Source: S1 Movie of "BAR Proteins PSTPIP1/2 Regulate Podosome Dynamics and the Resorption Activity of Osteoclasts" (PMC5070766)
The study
The authors deplete PSTPIP1, PSTPIP2 and proteins that bind them in multinucleated osteoclasts, and test what this does to podosomes (small F-actin-rich adhesion structures), to sealing zones (the compact belts that podosomes form on bone-like surfaces) and to digestion of the surface.

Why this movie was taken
It is the control for a companion movie of PSTPIP1-depleted cells. Osteoclasts derived from mouse Raw264.7 cells by RANKL treatment were grown on a hydroxyapatite-coated, bone-mimicking surface and infected with an adenovirus encoding the mRFP-tagged actin-binding domain of ezrin, which labels F-actin, including sealing zones. Whether this control received a negative-control siRNA is not stated in the caption. Single panel, one fluorescence channel shown in grey (brighter means more F-actin label). Live widefield time-lapse, 300 ms exposure, 1 frame per min; 30 frames, about 30 min. No clock or scale bar; scale not given.

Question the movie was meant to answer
How do the sealing zones of a control osteoclast behave over about half an hour, and do their size, shape, number or position change?

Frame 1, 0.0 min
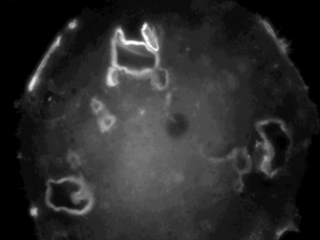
One very large osteoclast, formed by fusion of RANKL-treated macrophage-like cells, nearly fills the field on its hydroxyapatite coat. On such mineral, podosomes (actin cores anchored through integrins and linked by a looser actin mesh) pack into a sealing zone. In osteoclasts generally, this belt presses the membrane to the surface and encloses a space into which the ruffled border secretes acid and proteases. The belt must be stable enough to seal, yet its actin and podosomes turn over constantly, so rings can grow, fuse, move or disassemble. This control asks how much of that happens in half an hour when PSTPIP1 is not depleted.

The cell already holds several sealing zones at once, seen as closed F-actin belts around label-poor interiors. The largest is angular and abuts smaller rings on several sides, which could be budding from it, fusing with it or merely touching. Two other large belts lie toward opposite flanks. Tiny thick-walled rings and faint, open arcs are probably zones forming or dissolving; one frame cannot say which. Individual podosomes are not resolved within the belts. Separate F-actin lines the cell margin, with fine spikes on one side, and probably serves peripheral adhesion and protrusion. The central haze is likely unbound probe in the thick cell body.

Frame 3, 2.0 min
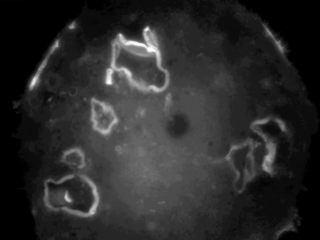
Within two minutes the osteoclast is already remodelling its sealing zones by expansion, fusion and local loss. Two tiny neighbouring rings widen until they touch at 1 min, then lose the wall between them and become one belt by 2 min. The largest zone likewise absorbs the small ring at its inner corner as their shared wall disappears, so that contact was a fusion, not budding. The faint ring near the lower-flank belt also widens and brightens, so these small rings were forming, while the open arc shortens.

Podosomes probably assemble on a ring's outer side and disassemble on its inner side, moving the belt outward without sliding it as a unit. Where two belts meet, the shared wall may lose its free outer side and dissolve. The lower-flank belt leaves its inward actin tongue behind as an isolated patch, then a crescent. The opposite flank's belt loses much of its margin-facing wall and probably its seal, while its neighbour enlarges.

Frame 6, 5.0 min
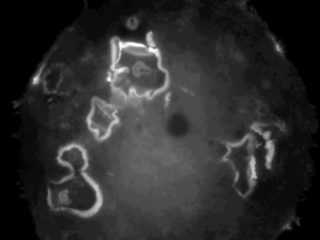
The osteoclast keeps enlarging its sealing zones by adding new actin at their edges and merging neighbours. Tiny F-actin rings appear just outside the largest zone's inner corner at 3 min and become a ragged cluster at 4 min. By 5 min the belt bulges around that area, leaving a stub of the old wall pointing inward. New podosomes probably nucleate ahead of the belt and are then incorporated, so it advances by assembly as well as fusion. On the lower flank, the small ring widens, touches the large belt and opens into it, forming an hourglass; the enclosed actin crescent spreads into a dimmer patch.

New zones start too: near the margin, a faint patch opens into a ring, as if podosomes are lost from its centre first. Another faint ring widens beside peripheral actin that is fading. An actin patch also grows inside the largest zone, perhaps new podosomes or actin at the ruffled border. On the opposite flank, the margin-facing belt fragments further while its neighbour strengthens its facing wall.

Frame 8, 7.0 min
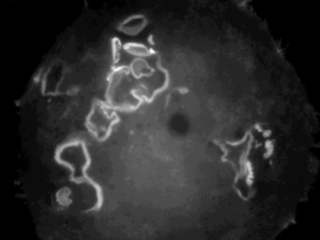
The osteoclast now builds new belts beside, and even inside, old ones while the older walls on their margin side are lost. The ragged actin cluster at the largest zone's inner corner condenses into a smooth wall by 7 min, extending the zone until it touches its neighbour. The patch inside this zone grows into a rimmed ring, so new podosomes now seem likelier than ruffled-border actin. The margin-side wall separates into narrow loops with gaps between them, which probably breaks the seal there. The small ring beyond it widens severalfold.

On the lower flank, the large lobe loses its margin-facing wall while actin spans the neck and closes the smaller lobe, partly reversing the fusion. The freed crescent enlarges into a notched disc, possibly a new ring's seed. The opposite flank's margin-facing fragments keep shrinking. Actin and podosome components released by dissolving walls may feed new rings, but one probe cannot show this.

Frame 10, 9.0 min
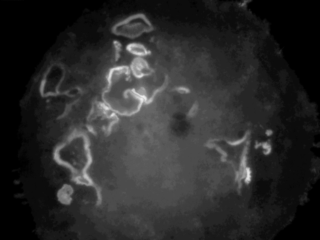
The osteoclast is breaking its largest sealing zone apart. The wall on the side away from the ragged neighbour fades from its margin-facing end at 8 min and is a short arm by 9 min, so that side has probably lost its seal. The rest of the belt thins and bows outward, while the old wall stub lengthens into a hook curling back inside it, perhaps starting to partition off a smaller zone. The ring born inside thickens and fills with actin. The ragged neighbour opens at its far corner and falls into pieces.

A second zone opens too: on the opposite flank, the lower walls of the larger surviving belt press together, its lower tip dissolves and its inward wall weakens.

Loss is selective: of the narrow loops left by the margin-side wall, one shrivels into a fading bar while the other rounds into a compact closed ring, and the ring beyond keeps widening. On the lower flank, the closed lobe broadens as its open partner's wall shortens. A patch near the margin opens into a small ring, supporting centre-first clearing. Such contrasts within one cytoplasm suggest local control of podosome turnover rather than a cell-wide switch.

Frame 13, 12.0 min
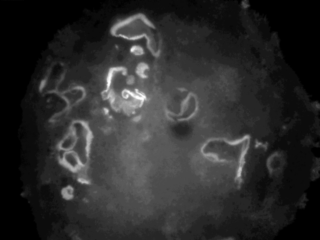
The osteoclast finishes dismantling its largest sealing zone and builds new belts elsewhere. By 10 min that zone's free arm is nearly gone and a dim haze lies behind its thin inner wall. The wall then frays at 11 min while F-actin floods the interior, probably as podosomes scatter or new ones form behind the failing belt. The hook coils tightly on itself, so it does not partition off a working zone, and the ragged neighbour is reduced to dots.

Near the cell centre, patches extend into arcs that nearly complete a ring by 11 min, with an inner strand crossing it. The zone beyond the shrinking compact ring recruits an adjacent patch, which hollows into a new lobe by 12 min. The lower-flank lobe is subdivided by internal loops, while the notched disc shrinks, weakening the idea that it was a seed.

On the opposite flank, the belt rounds its inner end, and a new ring opens by 12 min beside dwindling margin fragments. Local failure thus does not stop assembly elsewhere in the cell.

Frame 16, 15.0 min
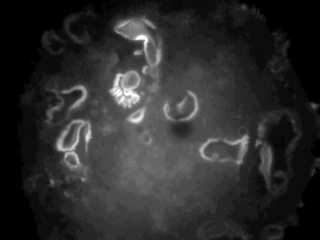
The osteoclast condenses the wreck of its largest sealing zone while founding and rapidly enlarging belts elsewhere. The scattered actin gathers into bright radial pleats and the remnant draws inward around the coiled hook. Probably the detached belt, no longer held taut by adhesions, contracts through actomyosin and buckles. Inside it, a dim patch opens into a ring at 13 min and swells into a disc with an actin-rich interior. The patch just outside hollows into a thick-walled ring.

Growth is fastest near the opposite margin, partly because zones merge. A second faint ring opens beside the small new one at 13 min, and by 14 min the two form one long belt several times the first ring's size, thickest on its inward side, with another small ring at its lower end. The older neighbour nearly recloses as its spare arm retracts, so a broken belt can be repaired. Faint rings also start at another margin.

The central ring never closes and loses its remaining cap. The lower-flank subdivisions become separate closed rings, while the notched disc all but vanishes. The zone beyond the shrinking compact ring fills with F-actin and its outer wall splits, resembling the largest zone's earlier failure.

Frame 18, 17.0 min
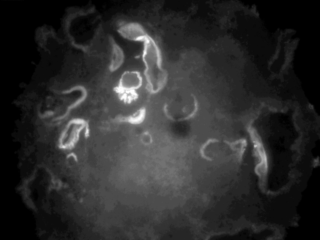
The osteoclast is shifting its sealing zones toward the margin: young peripheral belts widen while several inner ones fail. Faint rings at several margins enlarge markedly. The long belt near the opposite margin expands, its bright inward wall becoming continuous, while the small ring at its end disappears into it. Its older neighbour loses one side by 16 min and is split into an arc and a crumpled end by 17 min, so the repair inferred earlier did not last. The central arc fades too.

The contracted wreck shortens its pleats as the disc beside it gains a bright, scalloped rim. On the lower flank, the elongated ring becomes serrated and the small ring opens into a shrinking arch, suggesting that buckling often accompanies disassembly.

Assembly continues farther in. The zone beyond the compact ring's old site incorporates patches into a longer lobe, a new patch hollows into a crescent, and the thick-walled ring sprouts an actin tail. Freed actin may supply this growth, but that remains a guess.

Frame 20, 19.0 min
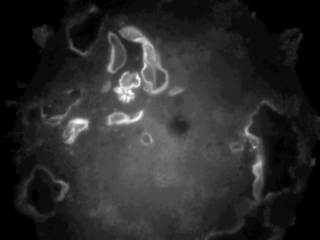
The osteoclast keeps replacing failing belts with new ones assembled beside them, so its zones relocate partly by rebuilding. The thick-walled ring's actin tail hollows into a closed ring while the parent loses its hole and opens into an arm. The nearby crescent lengthens into a complete belt, strongest on its margin-facing side. Beyond the compact ring's old site, the long zone's outer bulge clears into a sharply walled lobe by 18 min, but a thin strand still separates it from the actin-filled older part. Fresh patches appear beside this zone and beside the wreck, probably new podosome clusters.

Disassembly is equally quick. The central arc and the opposite flank's arc dissolve within two minutes, and the lower-flank ring crumples. The scalloped disc buckles inward, probably under actomyosin tension.

Larger peripheral belts sharpen and expand, and the long one now meets the enlarging belt at its lower end. However, two faint peripheral rings, on opposite sides of the cell, collapse into patches at small tips of the cell edge, so a marginal position does not guarantee survival.

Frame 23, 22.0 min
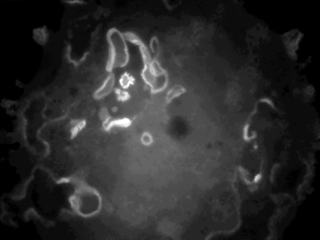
The osteoclast founds new belts and enlarges them within minutes, while larger zones break and merge. Just inward of the lower-flank peripheral zone, a faint ring appears at 20 min and by 22 min is a broad belt meeting that older zone, whose facing wall has dissolved to a crumpled remnant, as in earlier fusions. The patches beside the wreck and the long zone hollow into rings, supporting their reading as podosome clusters that clear from the centre. Another loop opens outside the long zone.

On the opposite flank, the long belt's bright inward wall snaps by 20 min, and the wall it shares with the belt at its lower end opens at the same time, so the two interiors now connect. Its upper end curls into a hook and its lower piece shrinks, while the neighbour's inward wall extends past the opening. Much of the long belt's margin-facing wall fades as well, so the joined space is probably not sealed.

The ring formed from the actin tail collapses into a dense bar, and the scalloped disc and wreck keep contracting. Another peripheral belt loses its margin-facing side. Yet the small central ring persists and thickens, so belt lifetime varies widely within this one cell.

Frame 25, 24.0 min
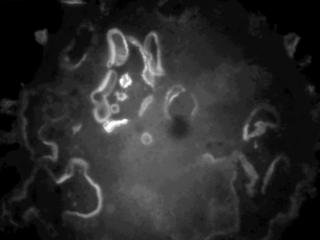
The osteoclast completes a fusion on the lower flank while pushing the merged belt outward. The crumpled wall between the two zones shrinks to a dot by 23 min and to faint specks by 24 min, leaving one shared interior. Meanwhile a diffuse actin patch just outside the belt becomes a dome, then a clear-centred bulge, supporting advance by assembling new podosomes ahead of the wall.

Farther in, two patches beside the dense bar hollow into rings, the larger joining the elongated belt above it. A dotted actin line condenses into a narrow new zone, and separate arcs start to outline a broader ring nearby. The long zone's rounded lobe dissolves as the loop beside it about doubles in length.

The contracted remnants dwindle, and the small central ring dims as its interior fills, perhaps starting to fail. On the opposite flank, most of the remaining wall between the two joined zones disappears, widening their shared label-poor interior, and two wall pieces lengthen along its inner side. A faint new arc closes a separate small loop around the hooked remnant. Joining is therefore real here, although the margin-facing side remains incomplete.

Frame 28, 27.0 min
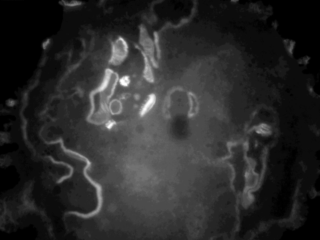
The osteoclast links lower-flank zones by building a common wall around them. The bulge reaches the neighbouring peripheral belt at 25 min, and by 26 min one continuous inward wall spans both, leaving the older facing walls as an internal strand. Fusion can therefore begin with new podosomes bridging the belts before the old partition dissolves.

Another belt expands rapidly at a different margin and reaches the failing loop beside the long zone, which has opened and filled with actin. Farther in, the elongated belt loses its partition, then its inner wall thins and wrinkles while streaked actin gathers inside; its small neighbour widens. The narrow new zone brightens into a spiky bar, perhaps already collapsing.

The small central ring vanishes by 26 min, confirming that it was failing. Nearby arcs join into an arch but do not close. On the opposite flank, separate fragments assemble into a narrow belt, while the hook condenses and its larger neighbour's inward advance stalls.

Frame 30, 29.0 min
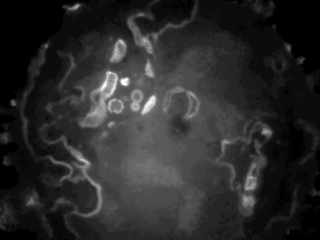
The osteoclast ends the half hour still replacing its sealing zones. Farther in, two small actin patches clear from their centres and grow into touching rings by 29 min. Their older neighbour has almost stopped widening, and its wall becomes scalloped and broken, probably an early sign of failure. The elongated belt splits in behaviour: its upper part stays a closed, pleated ring, while the lower part loses its margin-facing wall and collapses into streaked actin. The spiky bar condenses, confirming collapse, and the arch strengthens but stays open.

Near the failing loop, the expanding belt's facing wall fades as the loop sends an arc around it, probably joining them. Faint strands toward the margin sharpen into longer walls. On the opposite flank, the narrow belt crumples, so its assembly was short-lived. Beside it, the larger zone's inner wall bulges farther inward along its upper part while the lower part fades, and a faint arc appears nearer the margin.

In this control cell, therefore, zone size, shape, number and position all change within minutes, through local assembly, fusion and collapse; resorption itself was not measured here.

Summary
An osteoclast seals itself to mineral with belts of podosomes, and continuous actin turnover lets it rebuild these belts without moving the whole cell. This cell starts with several closed zones. By 2 min small rings have fused with neighbours, and by 5-7 min belts have advanced, probably by adding podosomes outside and losing them inside, as described in cultured osteoclasts [PMC3230604]. The largest zone then opens (9 min), fills with F-actin (about 11 min) and contracts into a pleated remnant (15 min). Meanwhile patches clear from their centres into new rings, which widen and merge; a patch stage before the ring is also known on apatite [PMC5979552].

From 15 to 22 min, peripheral belts expand while many inner ones collapse, though small inner rings keep forming. Zones join on the opposite flank from 20 min, and lower-flank zones fuse and share a new wall between 22 and 27 min. At 29 min the cell still holds long marginal belts, open arches, small rings and condensed remnants. Total belt area stays within roughly a tenth of its mean, so loss is largely matched by new assembly. Growth and loss side by side in one cytoplasm point to local control of podosome turnover.

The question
The movie answers clearly for this cell: size, shape, number and position of its sealing zones all change within minutes. About three quarters of belt-labelled area still carries belt after 2 min, but only about 40-45% after 5 min, against 16-21% expected by chance overlap. No starting belt keeps its original outline or place to the end. The angular zone at 0 min is reshaped by 7 min and a shrunken remnant by 15 min; long marginal belts are prominent at 22 and 29 min. Position changes through wall advance and through replacement, not drift of the cell. Number fluctuates through birth, fusion and splitting; open arcs make any exact count ambiguous.

Three other control movies of the paper behave similarly (39-64% after five frames), whereas the companion PSTPIP1-depleted cell keeps about 78% and most of its rings stay in place. That fits PSTPIP1 loss slowing zone turnover, but these are single cells, one control has changing illumination, and the frame intervals of the other movies were not verified. The siRNA status here is unstated, and neither sealing nor resorption was measured.

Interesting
1. Failing belts often fill with F-actin, then pleat and condense (11-15 min, again by 29 min). Actomyosin may contract belts that have lost adhesion. The sequence is clear, the mechanism a guess. Image myosin IIA and vinculin together with F-actin, then inhibit myosin acutely just after a belt opens: pleating should stop if tension drives it. Timing matters, because blebbistatin itself disassembles intact zones into single podosomes [PMC3230604].

2. An open ring forms beside the round, label-poor spot near the cell centre, dissolves, and an arch later forms at nearly the same place (15 and 29 min); neither closes. The spot hardly moves in half an hour. Mineral relief, an earlier pit or a cell structure there might favour assembly but prevent closure. Confidence is low, from two events. Map the coat and organelles live, then examine the same site by electron microscopy.

3. Several belts lose their margin-facing wall first (7 min, both flanks), suggesting regional control of podosome turnover. Confidence is low, because later failures contradict it: the long belt's inward wall snaps first (20 min), and the elongated belt's inner wall thins first (27 min). Score wall loss by orientation across many cells, with microtubules labelled and then perturbed.

